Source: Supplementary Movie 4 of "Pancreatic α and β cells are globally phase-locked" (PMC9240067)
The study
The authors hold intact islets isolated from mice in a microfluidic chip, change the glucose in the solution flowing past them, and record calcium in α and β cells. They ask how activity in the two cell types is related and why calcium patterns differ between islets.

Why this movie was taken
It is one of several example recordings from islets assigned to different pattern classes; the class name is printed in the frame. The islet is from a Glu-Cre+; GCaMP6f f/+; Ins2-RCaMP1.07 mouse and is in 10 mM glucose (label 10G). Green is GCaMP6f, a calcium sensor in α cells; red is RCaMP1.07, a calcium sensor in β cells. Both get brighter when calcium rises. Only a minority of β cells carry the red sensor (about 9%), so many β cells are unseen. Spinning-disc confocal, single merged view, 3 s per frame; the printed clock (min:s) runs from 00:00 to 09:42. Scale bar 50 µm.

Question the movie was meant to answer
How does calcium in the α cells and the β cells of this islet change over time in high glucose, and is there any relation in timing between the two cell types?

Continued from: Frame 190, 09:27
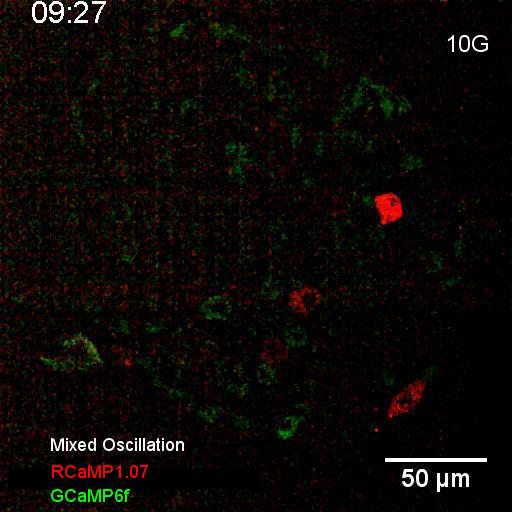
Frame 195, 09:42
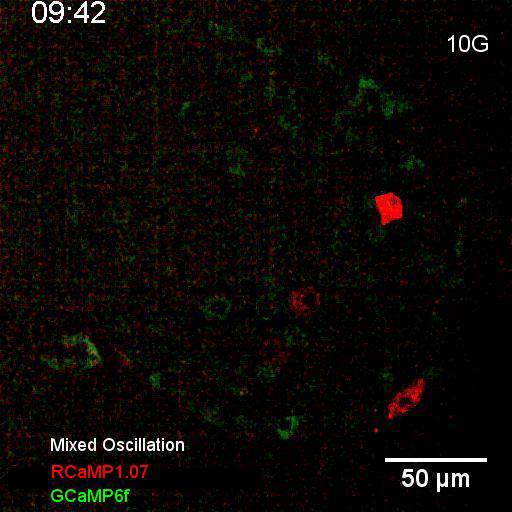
The islet ends the recording inside a β active phase, with the α cells still held mostly silent. RCaMP1.07 stays high in the paired β cell, while the edge β cell keeps brightening to the last frame and the deeper cells ease from their onset peak, so coupling again aligns onset better than what follows. This pulse has lasted at least 18 s, and its end is not seen.

The α cell touching the paired β cell stays dark throughout. Inhibition remains incomplete elsewhere: an upper-margin cell flares weakly at 09:33 and fades, and a small lower-islet cell and part of the upper-right group brighten weakly by 09:39–09:42. The lower-margin exception dims around 09:30 and partly recovers by 09:36, so its excitation is not confined to β onset, as I had suggested.

Over the whole movie, α bursts begin as β calcium starts to fall, and most long β pulses were followed by a brief lapse, a short β pulse and then a longer rest. Somatostatin from δ cells activated with β cells is the likeliest link, but this movie does not test it, and any glucagon drive onto β cells remains unproven.

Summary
In this islet, β cells and α cells take turns being active at a steady 10 mM glucose. The visible β cells rise together, within one 3 s frame at most upstrokes, as expected if gap junctions join them through the unlabelled network. Most α cells go quiet while RCaMP1.07 is high (03:24, 09:42) and fire together as it begins to fall, with full bursts near 00:42, 02:06, 03:12, 03:39, 05:03, 06:06, 07:12, 07:36, 08:42 and 09:03 and briefer ones at 01:48 and 04:48. The rhythm is compound: a long β pulse, a brief lapse with a cut-off α burst, a short β pulse, then a longer rest, repeating about every 80–90 s with one exception at 05:30–06:33. Within each shared window, α cells peak at different times (06:15), and after longer rests many run down before the β cells restart (07:54). After brief lapses (01:51, 03:21, 04:48, 07:18, 08:45), by contrast, β reactivation and α shutdown came within seconds of each other.

Somatostatin from δ cells activated with β cells is a plausible brake, with intrinsic α-cell fatigue probably adding to it; the α shutdown is faster than the roughly 10 s measured for that route elsewhere (PMC5767697), so other signals may help. Glucagon could help restart β cells, but neither hormone was measured.

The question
The movie answers the question partly. It clearly shows that both cell types pulse repeatedly and that their timing is related: most α cells fire as β calcium falls and are quiet during β active phases. The frames at 03:24 and 09:42 (β high, α mostly quiet) against 06:15 (β falling, α active) show this, and the switches at 06:06, 07:12, 08:42 and 09:03 repeat it. From β onset to the next α burst took about 12–18 s in short pulses and 33–36 s in long ones; the companion fast-class and slow-class islets show one such interval each, about 18–21 s and 30–39 s. The link is imperfect, because some α cells fire early and bursts often wane unaided. Cause and direction remain open, with few labelled β cells, no visible δ cells and 3 s sampling.

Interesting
1. β pulse length follows the preceding rest. Five rests of 6–9 s (before 01:51, 03:21, 04:48, 07:18 and 08:45) preceded pulses of 12–18 s; six rests of 27–36 s preceded pulses of 33–36 s. A slow process, such as ER calcium refilling or metabolic recovery, may need time to reset, or the short pulse may be a continuation of the same slow active phase. Sure of the pattern in this islet, unsure of the cause. Test: vary the rest with optogenetic β stimulation.

2. α bursts often fade without a visible β upstroke (06:15–06:30, 07:36–07:54), suggesting channel inactivation or δ-cell feedback. The fading is clear, its cause is not. Test: image δ cells and block somatostatin receptors.

3. One lower-margin GCaMP6f cell behaves oppositely to most α cells: it brightened within about 6 s of all 14 β upstrokes and also spikes within long β pulses (04:24, 08:18). It may be a distinct α cell or a mislabelled δ or β cell. Sure of the tendency, unsure of identity. Test: hormone staining of the same islet after imaging.

